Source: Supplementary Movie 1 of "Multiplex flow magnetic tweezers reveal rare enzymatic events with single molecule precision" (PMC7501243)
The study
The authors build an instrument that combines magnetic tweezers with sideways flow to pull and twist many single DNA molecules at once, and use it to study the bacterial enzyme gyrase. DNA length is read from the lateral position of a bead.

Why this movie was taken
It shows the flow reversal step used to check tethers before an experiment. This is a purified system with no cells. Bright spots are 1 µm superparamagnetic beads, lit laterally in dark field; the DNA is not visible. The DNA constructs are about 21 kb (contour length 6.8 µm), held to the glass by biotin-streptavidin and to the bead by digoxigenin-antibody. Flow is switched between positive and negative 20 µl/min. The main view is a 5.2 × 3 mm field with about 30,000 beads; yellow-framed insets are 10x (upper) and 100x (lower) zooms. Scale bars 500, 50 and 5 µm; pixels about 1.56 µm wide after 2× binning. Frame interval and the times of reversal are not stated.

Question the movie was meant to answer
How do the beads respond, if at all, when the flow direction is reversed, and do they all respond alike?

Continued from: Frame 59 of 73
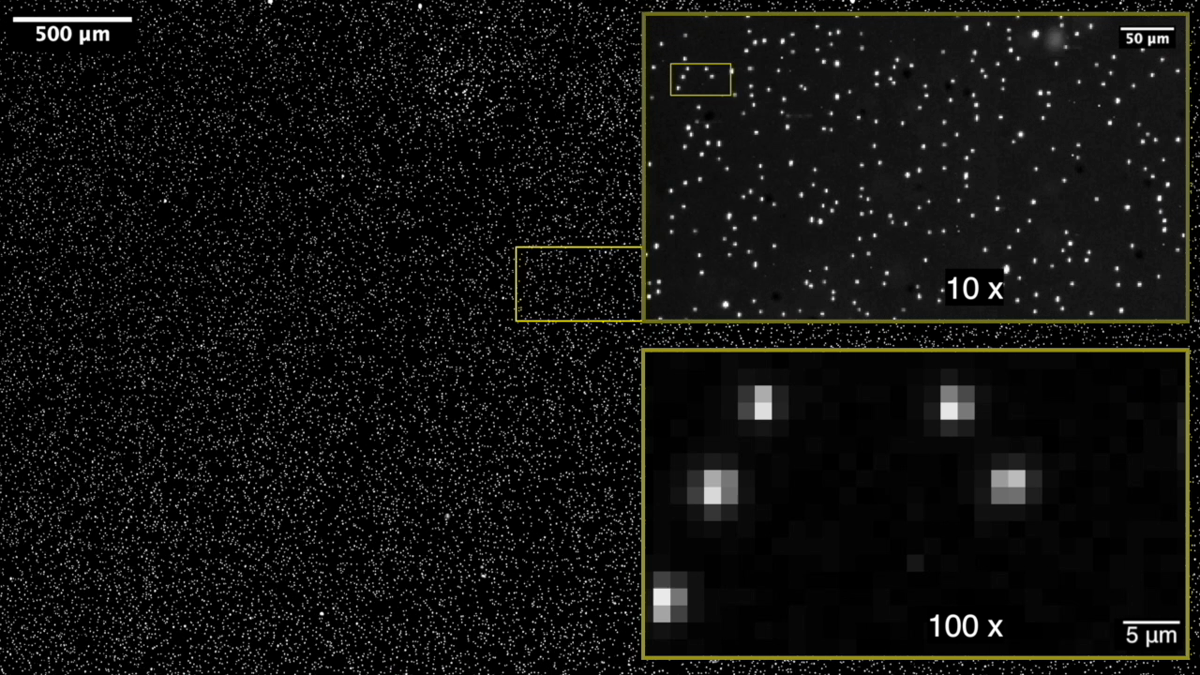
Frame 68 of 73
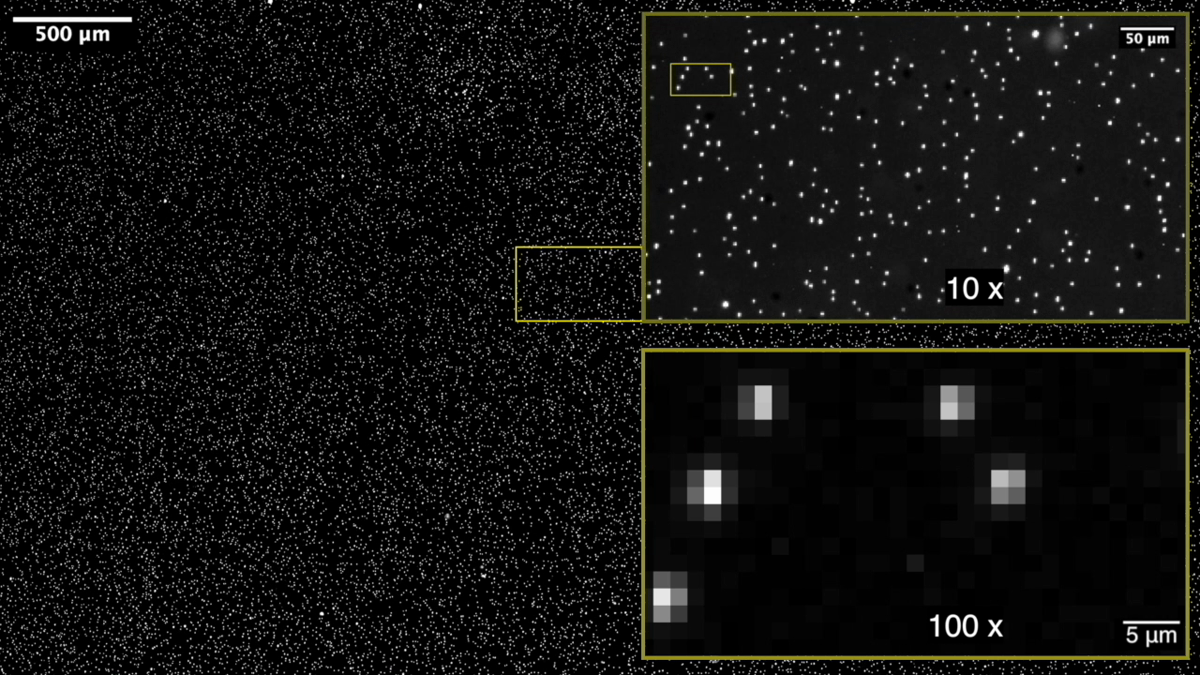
The DNA tethers have settled at the return endpoint and again hold their beads against leftward drag. In the highest zoom the middle-left and middle-right beads each move about another half micrometre downstream between frames 59 and 60; after that all five stay in the same pixels through frame 68. Because two beads share this last step, it is probably just the end of the swing, with small differences in timing between tethers.

In the wider zoom the streaking long-tether bead reaches its starting place by frame 60, after a return of about 39 µm that repeats its outward swing. Its tether is therefore intact and stably anchored, and the streak was its own transit. At frame 61 one of the beads left on the far side lets go and swings back about 13.7 µm, so it had been stuck only for a while. Four others remain there. Having crossed freely at the first reversal, they were probably trapped by contact with the glass during the hold. No bead that can be followed is clearly lost, so the attachments that can be followed have withstood two reversals.

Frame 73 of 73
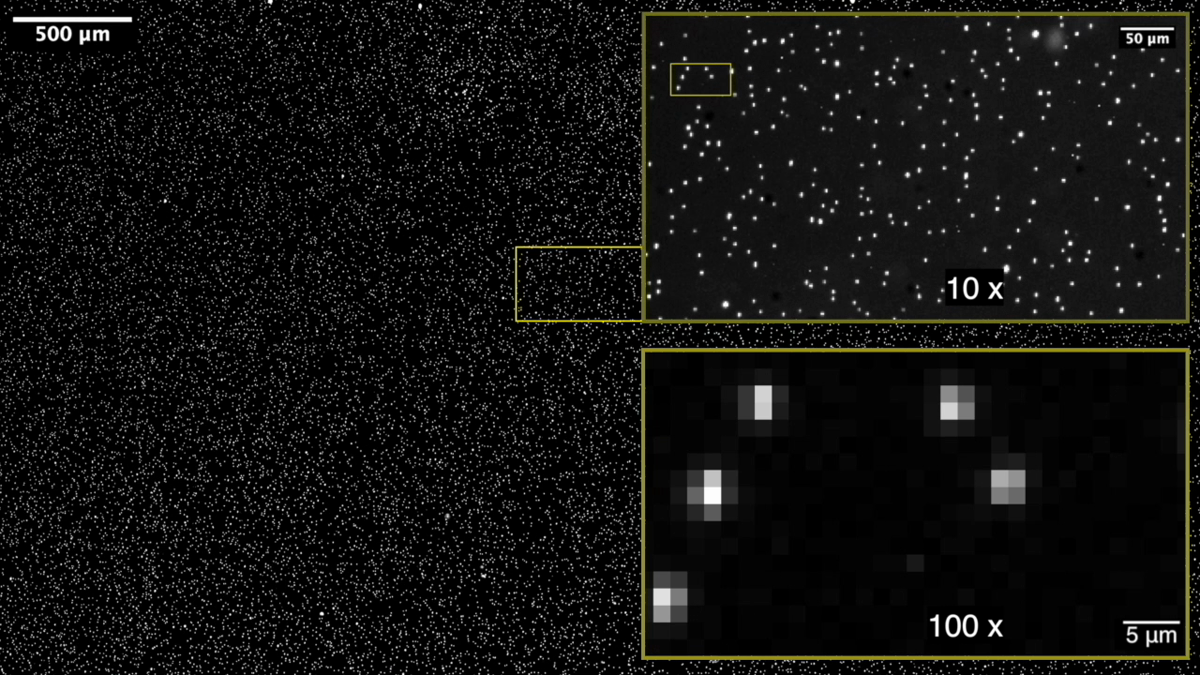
The tethers did not visibly change: the DNA stays taut on its starting side, with tension balancing drag, and all five beads in the highest zoom keep the same pixels to the end. The upper-left bead's light shifts briefly across the flow axis at frame 70 but is back at frame 71, so it is only flicker. The four beads stranded on the far side stay there, so their contact with the glass outlasts the movie.

Taken together, most beads that can be followed swing both ways by nearly twice the DNA contour length and then hold, as expected for a flexible tether between two sound attachments. Others stay put, swing short, swing three times too far, or stick and let go in their own time. Reversal can therefore sort usable tethers from the rest, but one reversal can misjudge a bead that is only temporarily stuck.

The test has limits. Two DNAs anchored close together could swing almost as far as one, and flow alone does not show whether a molecule can hold twist. For gyrase, which changes supercoiling, that would need the magnets to rotate the beads.

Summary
Each bead hangs from the glass by a DNA molecule too thin to see. Flow drag stretches the DNA until its rising entropic resistance balances the pull, so bead position reports where that balance lies. Through frame 10 the beads hold still. At frames 11–12 drag reverses: the five beads in the highest zoom swing to the other side of their anchors and settle by frame 13 about 13–14 µm from their start. This is close to twice the 6.8 µm contour length, so the DNA was probably near full extension on both sides. These five then hold through frame 57, while in the wider zoom a few beads that had ignored the reversal spring loose one at a time, at scattered frames up to 49. At frame 58 drag reverses again, and by frames 59–60 the five are back at nearly their frame 1 positions, where they stay to frame 73. About a quarter of the beads in the wider zoom do not move in either reversal, and four that swung out never return. Real durations are unknown because the frame interval is not stated.

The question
The movie clearly shows that most beads that can be followed respond to reversal by swinging along the flow axis, then stopping and holding. Frames 11–12 and 58–59 show the swings, frames 1 and 21 the two endpoints, and frame 73 the return. They do not all respond alike. In the wider zoom, of about 285 beads, roughly 60% swing about 13 µm, a quarter stay put and about a tenth swing only 2–11 µm. Two swing about 40 µm. Some respond late, most clearly at frames 30, 34, 47 and 61. Checking for tethers by changing the flow direction is an established step in similar assays (PMC2913797). Two parts stay open. The reason for immobility is not shown (adsorption and several DNAs both fit). Nor could the roughly 30,000 beads of the full field be followed singly, though the main view shows the same two groups, one still and one shifted about 13 µm. The movie's own description counts more than 16,000 as mobile.

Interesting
First, sticking is reversible. At least nine beads stay at their starting side after the first reversal, then jump downstream between frames 13 and 49, mostly by a full swing. Conversely, one bead returns late at frame 61 and four stay stranded on the far side. I am confident of these events; weak bead–glass contact as the cause is likely but not shown. In a similar assay a magnet is placed above the flow cell to limit such contact (PMC2913797). Repeating the reversal with and without magnetic lift, and timing the releases, would test it.

Second, two beads swing about 39 and 41 µm, close to three times the usual distance, and return. Three constructs joined end to end is a plausible cause. I am confident of the distance, less so of the cause. Cutting the DNA at a site present once per construct should shorten or release these tethers in a predictable way.

Third, the short swings are equal in both directions, so they reflect a repeatable limit: probably two DNAs with separate anchors, or a shorter molecule. Confidence in the cause is moderate at best. Varying the flow to measure force and extension, then rotating the bead, should separate these.

